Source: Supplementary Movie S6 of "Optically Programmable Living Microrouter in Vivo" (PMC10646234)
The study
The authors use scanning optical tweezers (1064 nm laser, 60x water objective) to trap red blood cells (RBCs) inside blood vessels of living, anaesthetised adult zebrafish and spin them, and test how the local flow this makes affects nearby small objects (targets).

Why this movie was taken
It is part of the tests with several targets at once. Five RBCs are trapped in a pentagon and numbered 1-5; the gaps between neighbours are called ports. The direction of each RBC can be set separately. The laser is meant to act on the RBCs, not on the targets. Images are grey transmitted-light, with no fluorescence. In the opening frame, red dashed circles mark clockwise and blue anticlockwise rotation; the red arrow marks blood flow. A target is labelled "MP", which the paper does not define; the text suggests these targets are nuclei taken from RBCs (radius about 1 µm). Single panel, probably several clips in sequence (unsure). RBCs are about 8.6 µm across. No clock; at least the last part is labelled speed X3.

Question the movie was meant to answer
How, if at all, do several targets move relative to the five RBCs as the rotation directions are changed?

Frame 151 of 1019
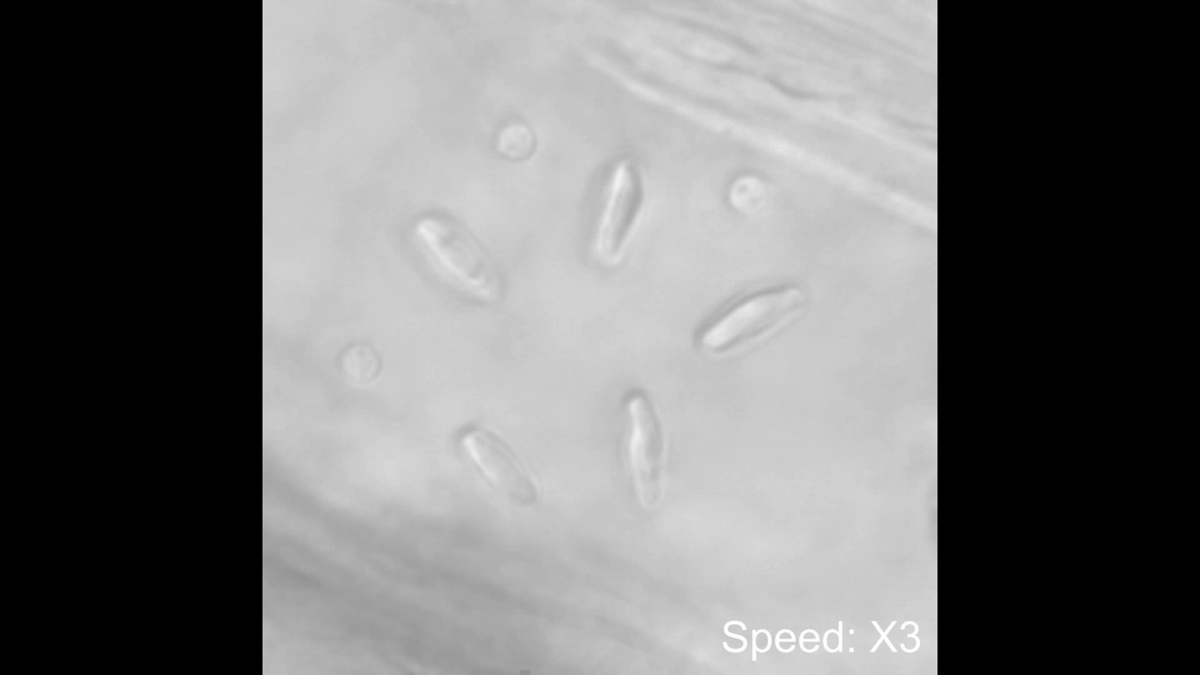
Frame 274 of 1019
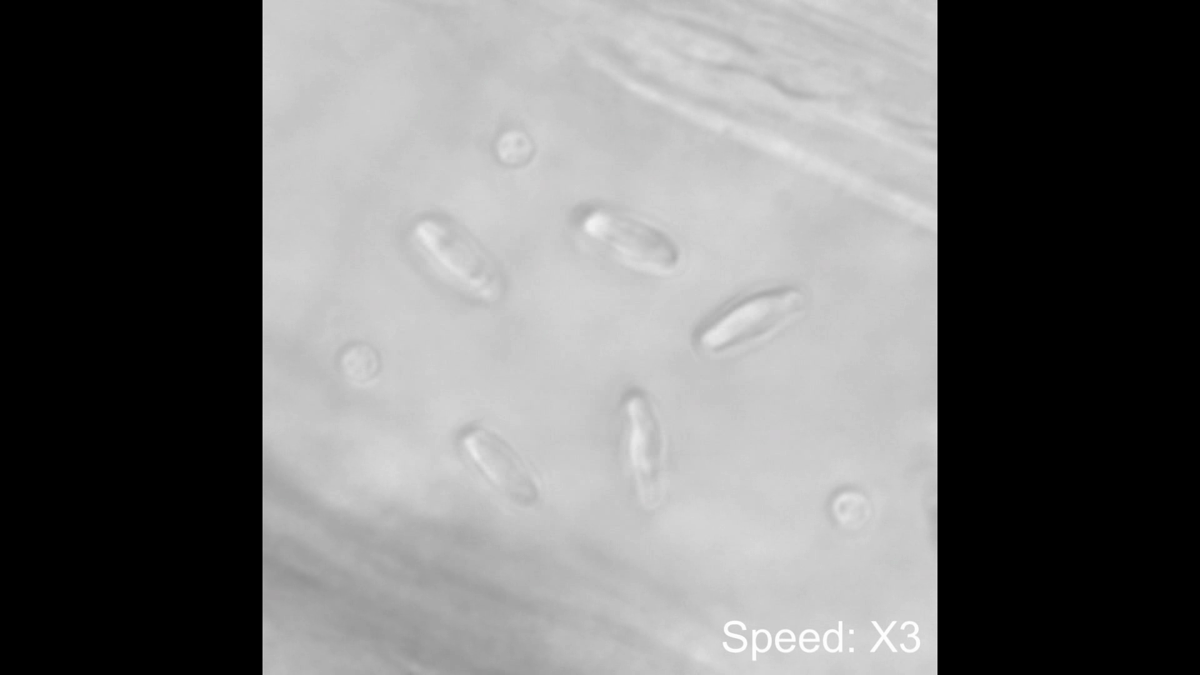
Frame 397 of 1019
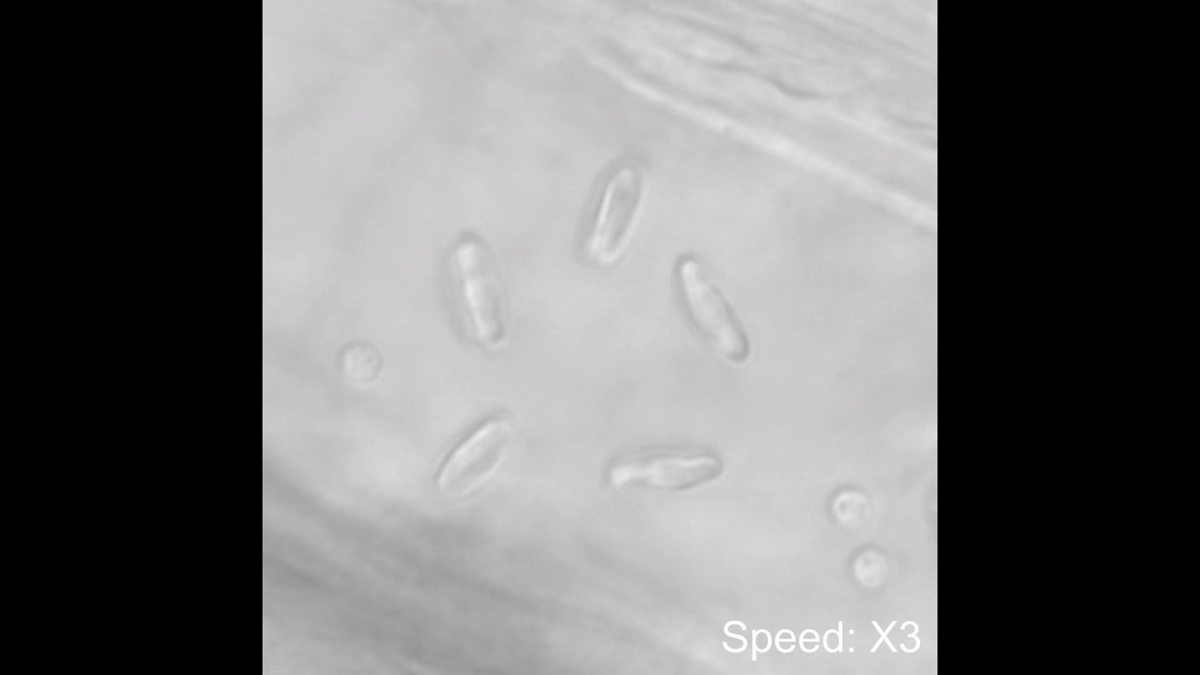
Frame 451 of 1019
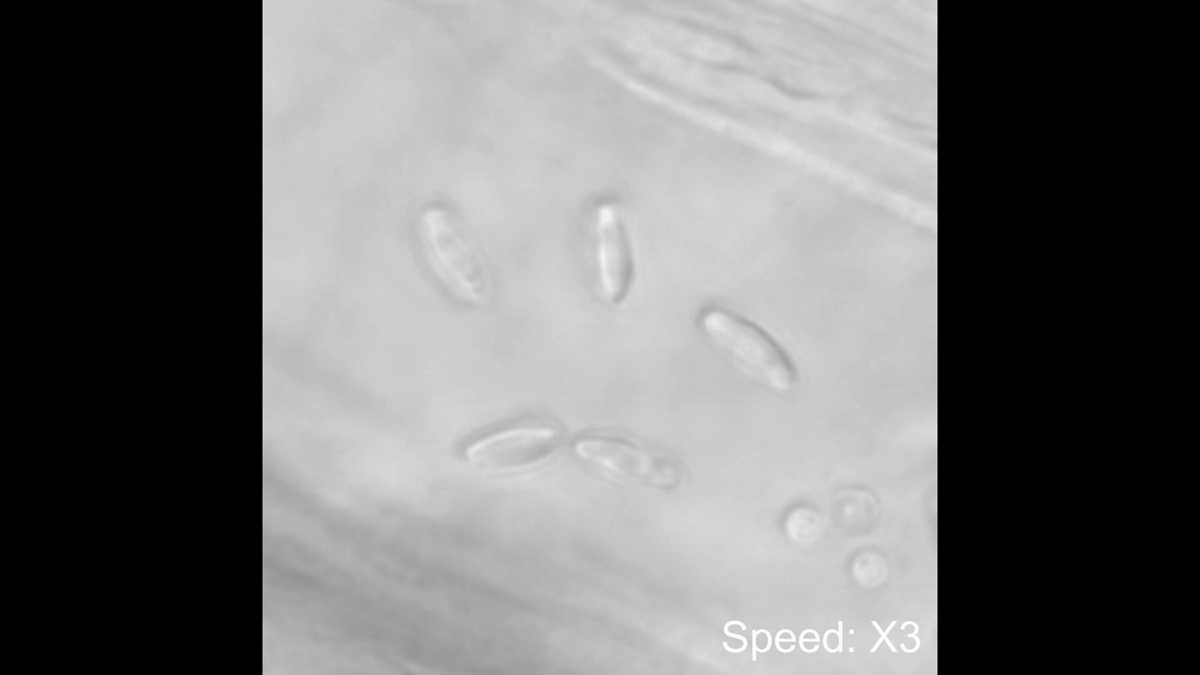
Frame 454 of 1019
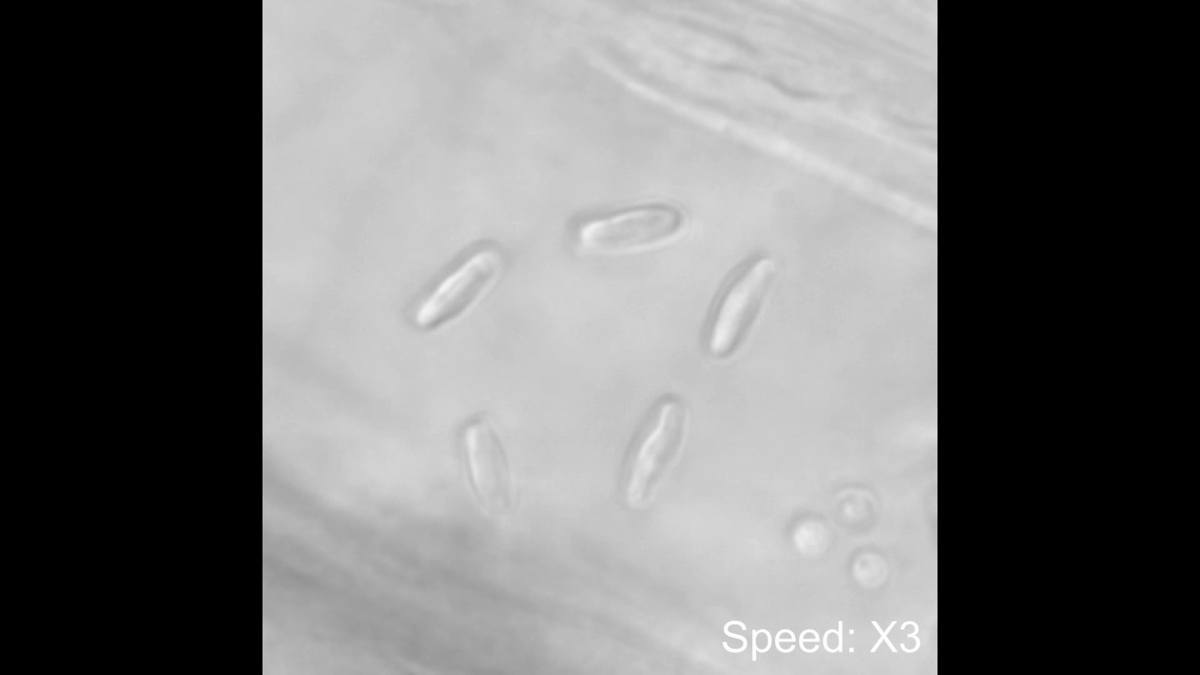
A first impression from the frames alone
The red cells turn about an off-centre pivot, so each works as an eccentric paddle and not as a spinner on its own axis. Seen: when a cell returns to nearly the same long-axis angle, its centre can lie about 0.4-0.5 of a cell length from where it was before. In frames 799 and 852 cell 5 has almost the same tilt but is displaced by about half a cell length, and cells 1 and 4 do the same between 300 and 355. The vessel tissue does not shift with them. Inference: the two positions are half-turns of a cell whose pivot sits roughly a quarter of a length from its centre, so its far end sweeps a wider disc than the circles drawn in frame 52. An eccentric paddle gives a once-per-turn pulsed flow with a net stirring part. The simple picture of steady rotors does not include this. It may arise because the trap grips one end, or because the authors steer one end round the other. The centre's orbit also tells the two ends apart, which would remove the half-turn ambiguity in rotation direction.

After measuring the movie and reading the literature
Trapped red cells spin about an off-centre point
In this movie each of five laser-held red blood cells turns about a fixed point roughly a fifth of a cell length from its middle, which is how the paper draws its two-laser-spot drive, although its flow simulation spins the cells about their middles.

What could not be tested comes first. The reader's claim that an eccentric cell gives a pulsed flow with net stirring needs target speed measured against cell phase. My one attempt lost the target. That part remains inference.

The motion itself is real. The reader saw that red cells returning to the same tilt can lie almost half a length away. I located every cell in every kept frame and asked whether its centre depends on its axis. It does: in 15 of 15 cell/clip combinations the centre circles a point 0.14-0.23 of a length away, cleanly in 14. Shuffling angles raises the error from 3-7 px to 11-18 px. Pivots stay within a few pixels in clips 1 and 2 and the vessel wall hardly moves, so drift and repositioning do not explain it. Half-turn positions are therefore about 0.4 length apart, as the reader estimated. Phase steps of about 102 degrees also give the direction of rotation.

Some results go against a perfectly uniform picture. Clip 3 is noisier. One named frame (799, cell 5) and the cell 4 pair were mis-tracked. Clip 2 cell 4 changes its offset from about 0.11 to 0.2 near frame 600, either by sliding or by tracking bias.

Elsewhere the motion repeats in the single cell of Movie S2 and in 4 of 5 cells of a Movie S5 clip; Movie S4 gives 5 of 10. The five-cell clip of S2 does not support it: four fits failed and one came out nearly centred (0.04). These movies had no shuffle control.

The likely cause is ordinary. Supplementary Figure S1 draws a fixed trap inside one end of the cell and a second trap scanned round a circle; Figure 2a draws the same off-centre pivot. The reported rotation radius, 5.8 um, exceeds half a cell by 0.17 length, close to the tracked value. That this movie used this drive is inferred, because the trap positions cannot be seen. The nearest earlier paper, PMC7375249, fixed the cell centre instead.

What I did not find in the passages read is any comment that the simulation's rotors are centred whereas these cells are not. That mismatch is small and its effect on the targets is unmeasured. The finding is a real, designed feature already drawn in the source paper, so interest is low.

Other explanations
1) Pattern repositioning or stage drift (about 1%): pivots and walls still, shifts follow axis phase. 2) Tracking bias from uneven contrast (about 2%): the eye sees the displacement and shuffling angles raises the residual; but the same tracker was not run on a known centred rotor (Movie S1 was measured by thresholding), and the clip 2 cell 4 change could be bias. 3) Accidental end-gripping by a trap meant for the centre (about 2%): Figures S1 and 2a draw an off-centre pivot, though the text says 'around their own axes'.

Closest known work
Nearest: PMC10646234 (source, opened): the same off-centre two-trap drive, drawn and measured by radius. PMC7375249 (same kind of RBC rotation in zebrafish vessels, 2020; opened by targeted passages): states that the cell centre was fixed and the cell rotated around its centre, so the pivot differs. PMC10288256 (diatom rotated by annular scanning; opened by passages): local flow from a scanned-trap rotor; passages read give no off-centre pivot. PMC6418258 (indirect trapping with micro-rotors): abstract only. Left as new: only the noted mismatch between eccentric cells and centred simulated rotors, with no measured consequence.

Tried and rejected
Needed but missing: target speed against cell phase (S4 target lost, template correlation median 0.39, so its spectrum says nothing); the commanded trap path (not available); a centred-rotor control through the same tracker, and angle-shuffle controls in the other movies (not run; calls used up). Failed methods: background subtraction, as pivots stay in the median image; Viterbi tracking assuming small turns, which gave R2 near 0 because cells turn about 102 degrees per kept frame; first multi-movie tracking. Median-image pivot blobs are not proof, since a centred rotor would leave one too.

